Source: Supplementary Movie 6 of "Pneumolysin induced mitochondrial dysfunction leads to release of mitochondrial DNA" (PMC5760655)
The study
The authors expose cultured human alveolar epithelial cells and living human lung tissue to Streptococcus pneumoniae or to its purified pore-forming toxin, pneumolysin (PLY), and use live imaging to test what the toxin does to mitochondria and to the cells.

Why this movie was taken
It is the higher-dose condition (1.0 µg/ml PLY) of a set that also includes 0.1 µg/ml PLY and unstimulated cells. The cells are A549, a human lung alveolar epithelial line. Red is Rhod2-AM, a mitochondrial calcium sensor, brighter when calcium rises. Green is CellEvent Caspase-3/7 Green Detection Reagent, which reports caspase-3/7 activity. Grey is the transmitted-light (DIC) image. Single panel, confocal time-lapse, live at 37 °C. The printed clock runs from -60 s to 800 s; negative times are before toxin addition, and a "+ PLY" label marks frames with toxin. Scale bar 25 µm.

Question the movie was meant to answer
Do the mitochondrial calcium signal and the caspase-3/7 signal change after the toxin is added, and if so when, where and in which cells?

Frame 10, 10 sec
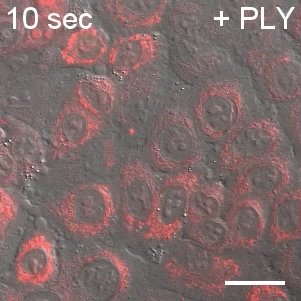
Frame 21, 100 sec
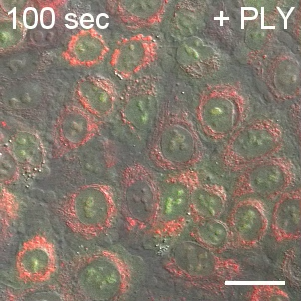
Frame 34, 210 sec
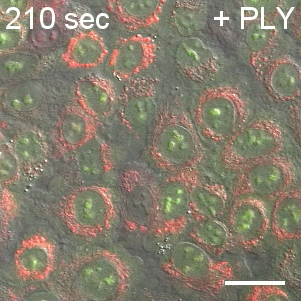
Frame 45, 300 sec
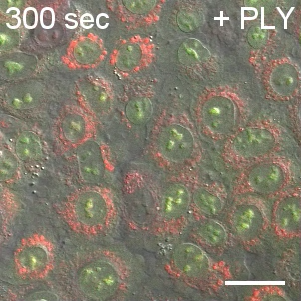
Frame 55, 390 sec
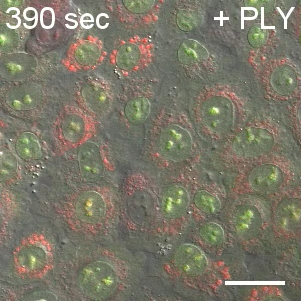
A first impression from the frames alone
One cell recovers from the first Rhod2 rise, brightens again abruptly at about 130 s, and never gains the caspase-3/7 reporter. Seen: this cell, whose nucleoli already held Rhod2 before toxin, brightens by 10 s and falls back toward its pre-toxin level by about 60-100 s. It jumps again at about 130 s, then declines slowly. It stays reporter-negative to 800 s and later carries a rounded bulge at its margin. Known: nucleated cells can reseal pores formed by cholesterol-dependent toxins by shedding vesicles or by endocytosis, and calcium entry drives that repair. Inference: calcium entry, repair, then a second hit or calcium release from stores, in a cell that kept its barrier to larger molecules. Its signal sits largely in nucleoli and cytosol, so it may report bulk calcium rather than mitochondrial calcium. Most neighbours show one sustained rise, so this looks like a separate single-cell fate.

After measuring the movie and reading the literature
One toxin-hit cell brightens twice
In one of 24 lung cells measured after a pore-forming toxin was added, the calcium-dye signal cleared from the nucleus and cytosol within a minute and jumped again at about two minutes, while a mitochondria-rich patch that had never cleared grew dimmer.

The mechanism behind this event cannot be tested in this movie: there is no repair marker, impermeant dye, potential dye or second calcium sensor in the cell, and no second Rhod2 movie at this dose. What can be tested is whether the event is there, and it is.

One of 24 measured cells brightens twice. Below the clock text its Rhod2 signal goes from 12 before toxin to 43.5 at 10 s, falls to a flat 17 from 60 to 110 s, jumps to 31 at 130 s and fades slowly. The jump is about 30 times its frame noise; the biggest comparable step in the 23 other cells is 4.3. Shifts are at most 0.5 px, global signal is steady and neighbours do not jump. The cell stays almost free of reporter (+4.2, against +13 to +31 in 22 cells). A second reporter-low cell has no second peak, so 1 of 2 reporter-low cells is two-peaked and the features need not go together.

The word 'recovers' is too broad. Nucleus and cytosol cleared; the mitochondria-rich patch of the cell stayed about twice its baseline, and fell by 23% as nucleus and cytosol lit up again. Re-entry into working mitochondria should have brightened it, so I favour a delayed loss of calcium control with mitochondrial failure. This is an inference at about 0.4. Against it: the patch was already fading, and relative to that trend its extra fall is between 1.5 and 5 residuals depending on the mask; the in-plane total rose, so fresh calcium or out-of-plane signal is needed; one of 12 other mitochondrial clusters dimmed as much at that time; and a nucleolus elsewhere brightened with no loss around it. TMRE loss at this dose is staggered, with 5 of 46 regions holding to frame 47 or beyond, but those are other cells. Pore repair followed by renewed entry stays almost as likely and may be the trigger.

The event is absent from the 0.1 µg/ml and unstimulated Rhod2 movies (0 of 2).

Figure 3 and the supplement average about 250 cells per frame and show one rise and slow fall. The nearest paper opened shows repeated calcium peaks in single astrocytes under pneumolysin, and a review lists its kinetics as multiphasic. What remains new is one A549 cell whose mitochondrial and nuclear signals part at the second peak; I did not find this in a limited search. It is a lead for single-cell replicates, not a fate.

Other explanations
1. First reader: pore repair, then a second hit. About 0.35. For: fast clearance, toxin still present, in-plane signal rises. Against: mitochondrial patch dims rather than brightens. May be the trigger for the best explanation; the two overlap.

2. Endogenous oscillation or ER release with few pores. About 0.15. For: single astrocytes flicker under pneumolysin. Against: one event, slow decay over minutes.

3. Focus, stage, text or compression artefact. Under 0.05 for the second peak; about 0.1 for the dimming of the patch, which lies at the field edge beside text.

4. Reporter-low because unloaded, not because the barrier held. Cannot be excluded: green is near zero in every cell before toxin.

5. Green bleeding into red. Excluded here; the cell has almost no green.

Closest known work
Nearest: PMC11209487 (opened). Pneumolysin on glia with Cal520: individual astrocytes show repeated calcium elevations and drops, microglia a plateau. Same toxin and single-cell repeated peaks; differs in cell type, dye and absence of a mitochondrial readout.

PMC6215193 (opened): review listing pneumolysin calcium kinetics as multiphasic, and attributing multiphasic kinetics to pore opening/closing or pore removal by repair.

PMC3385639 (opened): delayed calcium deregulation in SH-SY5Y cells under methadone, with mitochondria implicated; slower, different insult.

PMC3931818 (opened): streptolysin O; shedding repairs pores, lysosomes repair later self-inflicted damage. Annexin readout, different toxin.

PMC5760655 (source, opened): averages only.

Left as new: in one A549 cell, a second nuclear/cytosolic rise while a mitochondrial patch dims.

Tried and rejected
Stage shift, focus, text or scaling as cause of the jump. A shared two-peak pattern: other cells show small common dips at frames 14-20 and slow rises; some other high local scores probably come from mitochondria moving through a small window. The second reporter-low cell as a repeat: no second peak. Pure dye redistribution: in-plane sum rises. A late red rise in another nucleolus (x~74, y~126; 48 to 118 between frames 38 and 74) had no matching fall in its ring, so it does not support mitochondria-to-nucleus transfer. A clear-cut mitochondrial drop: sign holds in 5 of 5 masks, size depends on mask.

